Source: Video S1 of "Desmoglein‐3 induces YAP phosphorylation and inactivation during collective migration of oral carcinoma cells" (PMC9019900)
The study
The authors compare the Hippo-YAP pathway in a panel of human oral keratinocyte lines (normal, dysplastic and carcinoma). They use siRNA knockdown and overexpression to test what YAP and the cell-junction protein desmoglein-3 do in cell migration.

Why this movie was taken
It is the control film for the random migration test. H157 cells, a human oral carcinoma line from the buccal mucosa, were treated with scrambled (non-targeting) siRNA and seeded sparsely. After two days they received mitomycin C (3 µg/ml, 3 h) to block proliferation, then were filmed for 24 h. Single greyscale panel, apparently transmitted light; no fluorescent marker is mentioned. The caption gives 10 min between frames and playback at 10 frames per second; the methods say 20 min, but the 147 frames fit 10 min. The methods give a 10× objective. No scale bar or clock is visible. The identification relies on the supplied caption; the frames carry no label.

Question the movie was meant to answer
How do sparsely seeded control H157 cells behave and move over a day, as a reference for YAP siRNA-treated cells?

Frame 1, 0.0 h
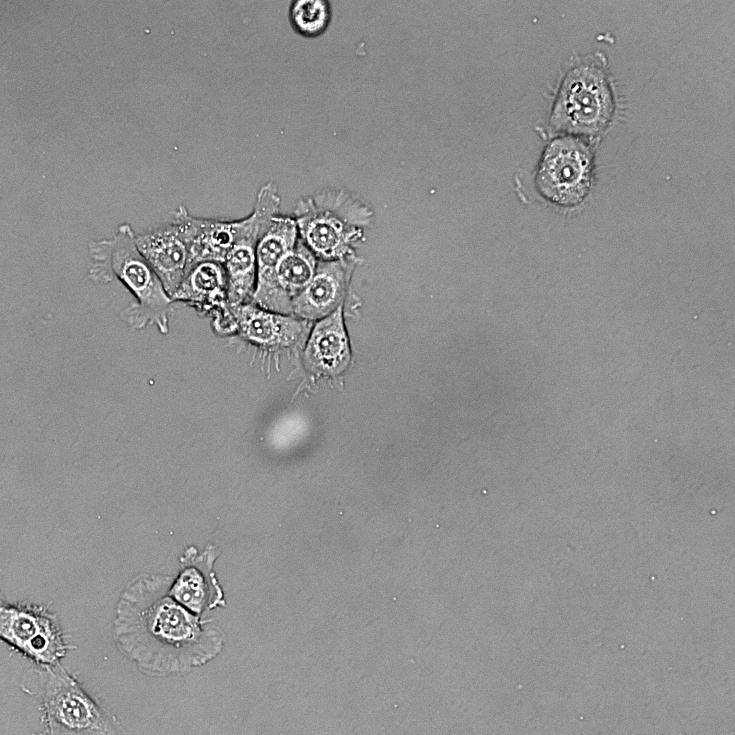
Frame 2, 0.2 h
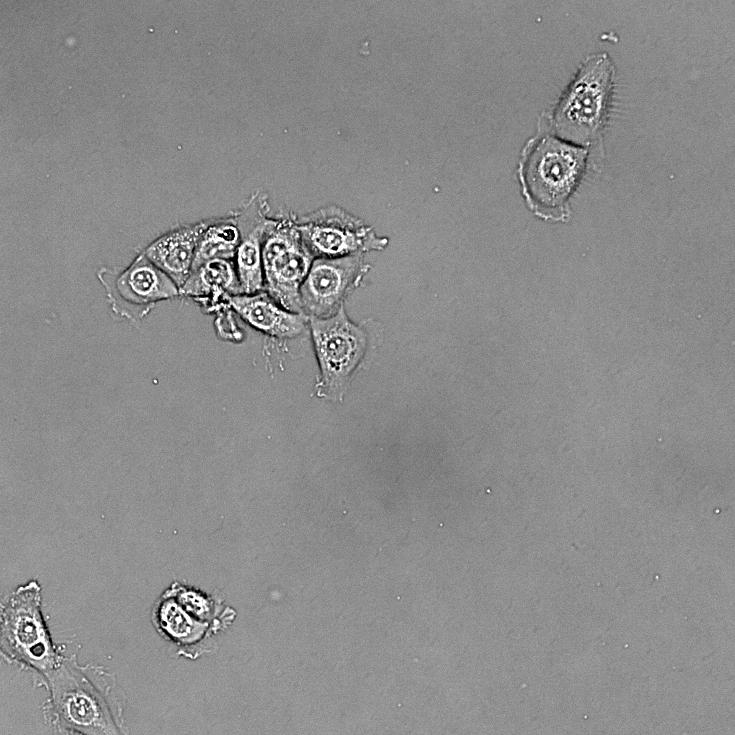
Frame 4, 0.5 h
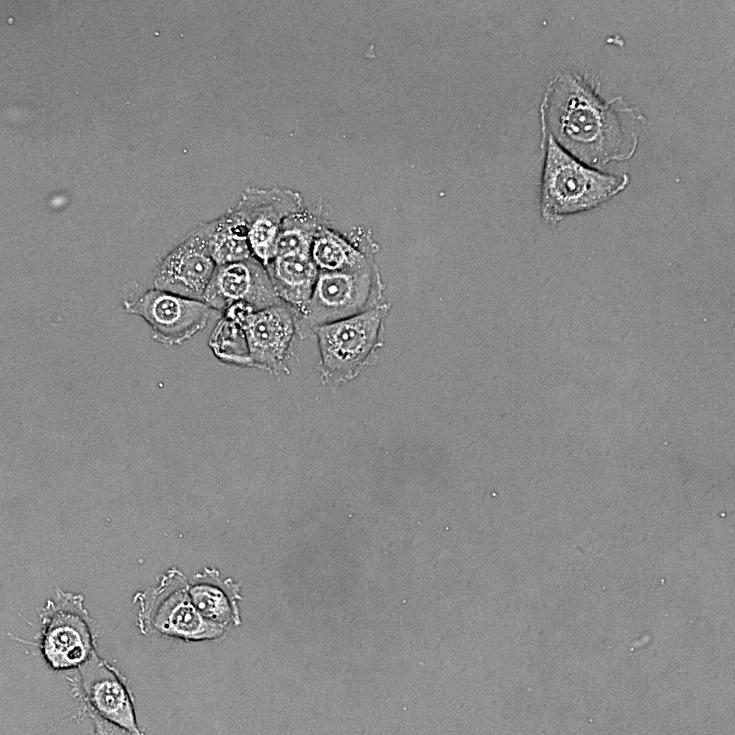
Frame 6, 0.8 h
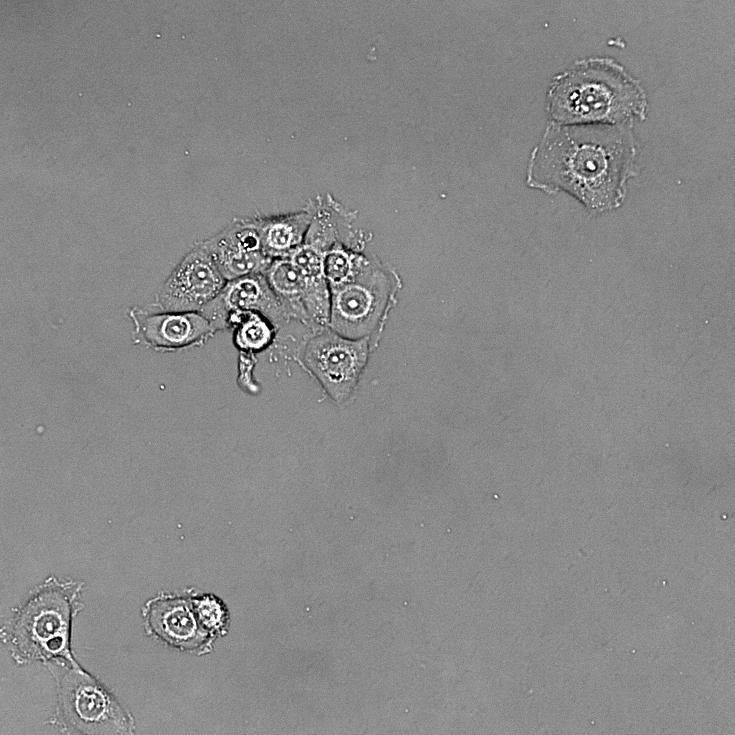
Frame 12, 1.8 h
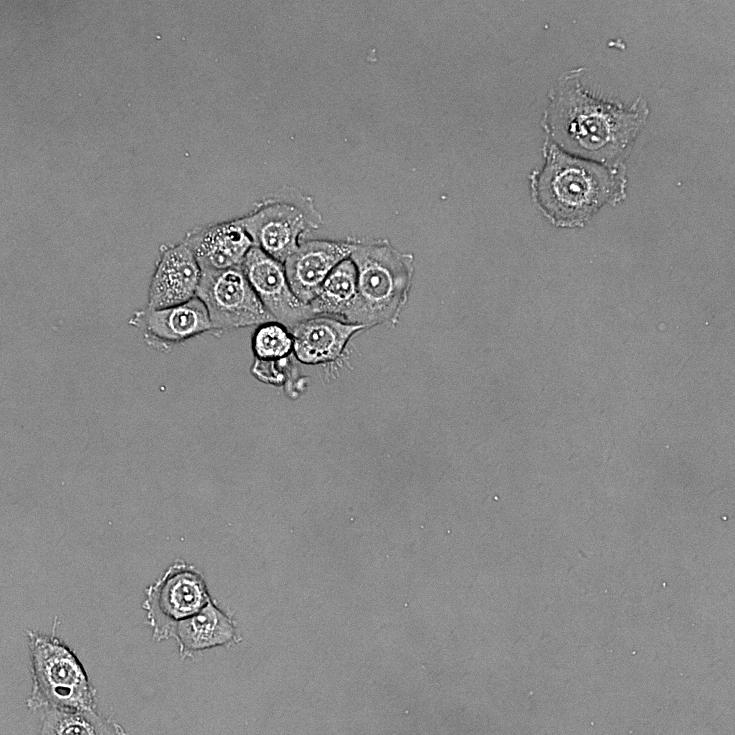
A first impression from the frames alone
A two-cell carcinoma group reverses handedness, then rotates for about 13 h around an intact junction. Seen: the pair turns clockwise by nearly half a circle until about 3.3 h. It then makes almost two and a half counterclockwise turns until about 16.6 h, while its centre moves little and the border persists. Known: small epithelial groups can rotate when polarised cells pull off-axis across a junction. Inference: the early reversal followed by long persistence suggests handedness is a remembered but resettable polarity state, not a fixed cell chirality. Rotation stalls when the cells form opposed outward protrusions. The same doublet can therefore pass from rotation to tug-of-war to separation, which makes it a useful minimal system for junction-dependent polarity.

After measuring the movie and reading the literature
A rotating cancer-cell pair reverses direction once
One joined pair of mouth-cancer cells, of seven pairs examined, turned clockwise by nearly half a turn, paused, then turned counterclockwise about 2.4 times in 13.5 hours while staying joined.

No test here reaches cause. There is no polarity marker or force map, and too few pairs to measure how often direction switches. What follows is one well-measured event and a known explanation.

The rotation is real. In the control film two joined H157 carcinoma cells can be told apart throughout: one has a large ring-edged nucleus, the other a small nucleus and later a dark vacuole. I marked both nuclei in frames 1-112 and followed the line between them. It turns about 161 degrees clockwise by 3.3 h, hovers for about an hour, then turns about 862 degrees counterclockwise, 2.4 turns, by 16.8 h. In frames 22-96, 89% of steps are counterclockwise. No step exceeds 39 degrees, so the nuclei were not confused. Fixed specks show that the stage did not turn. The border stays visible during turning. The centre is less still than stated: its net shift is about 1.3 nuclear separations.

From about frame 97 the cells protrude in opposite directions, rotation stalls, and a tether is drawn out. A thin thread is still present at the last frame, after one cell has left the view, so full separation is not seen.

Multi-turn rotation occurred in 1 of 7 pairs examined. The other pair in this film kept its orientation. In the other movies, by eye, one YAP-siRNA H157 pair turned roughly 140-150 degrees and came partly back, one wobbled, and three H413 pairs rocked, barely turned or shifted irregularly. Two more movies were seen only as overviews.

The likeliest explanation is ordinary pair rotation, with protrusions offset across the junction. The reversal argues against strictly fixed handedness in this pair. It does not show memory; a direction chosen by chance, held for hours and chosen again would look the same. The early clockwise phase may reflect a disturbance at the start, because the pair contracts between the first two frames.

The source paper's plot of this experiment, Fig. 2C, gives tracks, distance and speed, and the passages and supplement I read do not mention rotation. The nearest paper opened, on T84 colonies (PMC9943890), already reports persistent unconfined rotation in either direction, though without reversal within a cluster. What is left as new is one reversal inside one pair. Searches were limited, and pair-rotation papers I recall were not retrieved, so novelty is low.

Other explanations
1. Nucleus swap: excluded by two distinguishable nuclei and a maximum step of 39 deg at full rate; <0.01. 2. Stage or image rotation: excluded by fixed specks and the non-rotating pair in the same field; <0.01. 3. Strict fixed cell chirality: this pair turns both ways, and so does one S2 pair; a weak bias cannot be tested with 7 pairs; about 0.05. 4. Angular wandering without persistence: 89% of steps share one sign and 862 deg accumulates, against it; about 0.02. For it elsewhere: rocking in S8 and S7. 5. One motile cell crawling round a passive partner: both nuclei and both margins move, but there is no polarity marker; about 0.1. 6. Disturbance at the start of filming causes the early clockwise phase and so the apparent reversal: the pair contracts sharply between frames 1 and 2; not excluded as a trigger, about 0.15, and compatible with the main explanation, so these figures do not sum to 1.

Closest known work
Nearest opened: PMC9943890 (passages). Freely expanding T84 epithelial colonies rotate persistently without confinement, clockwise or counterclockwise with equal likelihood. Same: epithelial cells, no imposed confinement, persistent rotation, no shared handedness. Differs: clusters rather than a pair; direction does not change over time there, though the paper mentions switches seen elsewhere in confluent MDCK cells. Left as new: one within-pair reversal across a visible junction, in one H157 pair. Not opened, abstracts or openings only: PMC6904747 and PMC8128884 (keratinocyte colony motion by optical flow) and PMC11687927 (model of polarity across a junction). Rotating two-cell keratinocyte colonies, pairs on adhesive islands and MDCK doublets are recalled from memory, were not retrieved by my searches, and would lower the novelty further.

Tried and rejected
Rejected: nucleus swap and aliasing; stage rotation or drift; rotation as a general behaviour of pairs (1 of 7 multi-turn). A YAP or DSG3 effect was not claimed: one or two pairs per condition. Limits: refined marks are seeded by the hand marks, so not independent; angles in other movies are by eye; S3 and S4 are overviews only; the upper-right pair was sampled every 10 frames. My first version said that the pair separated by frame 140; rechecking a check shows a thread still present at frame 147, so that is withdrawn.

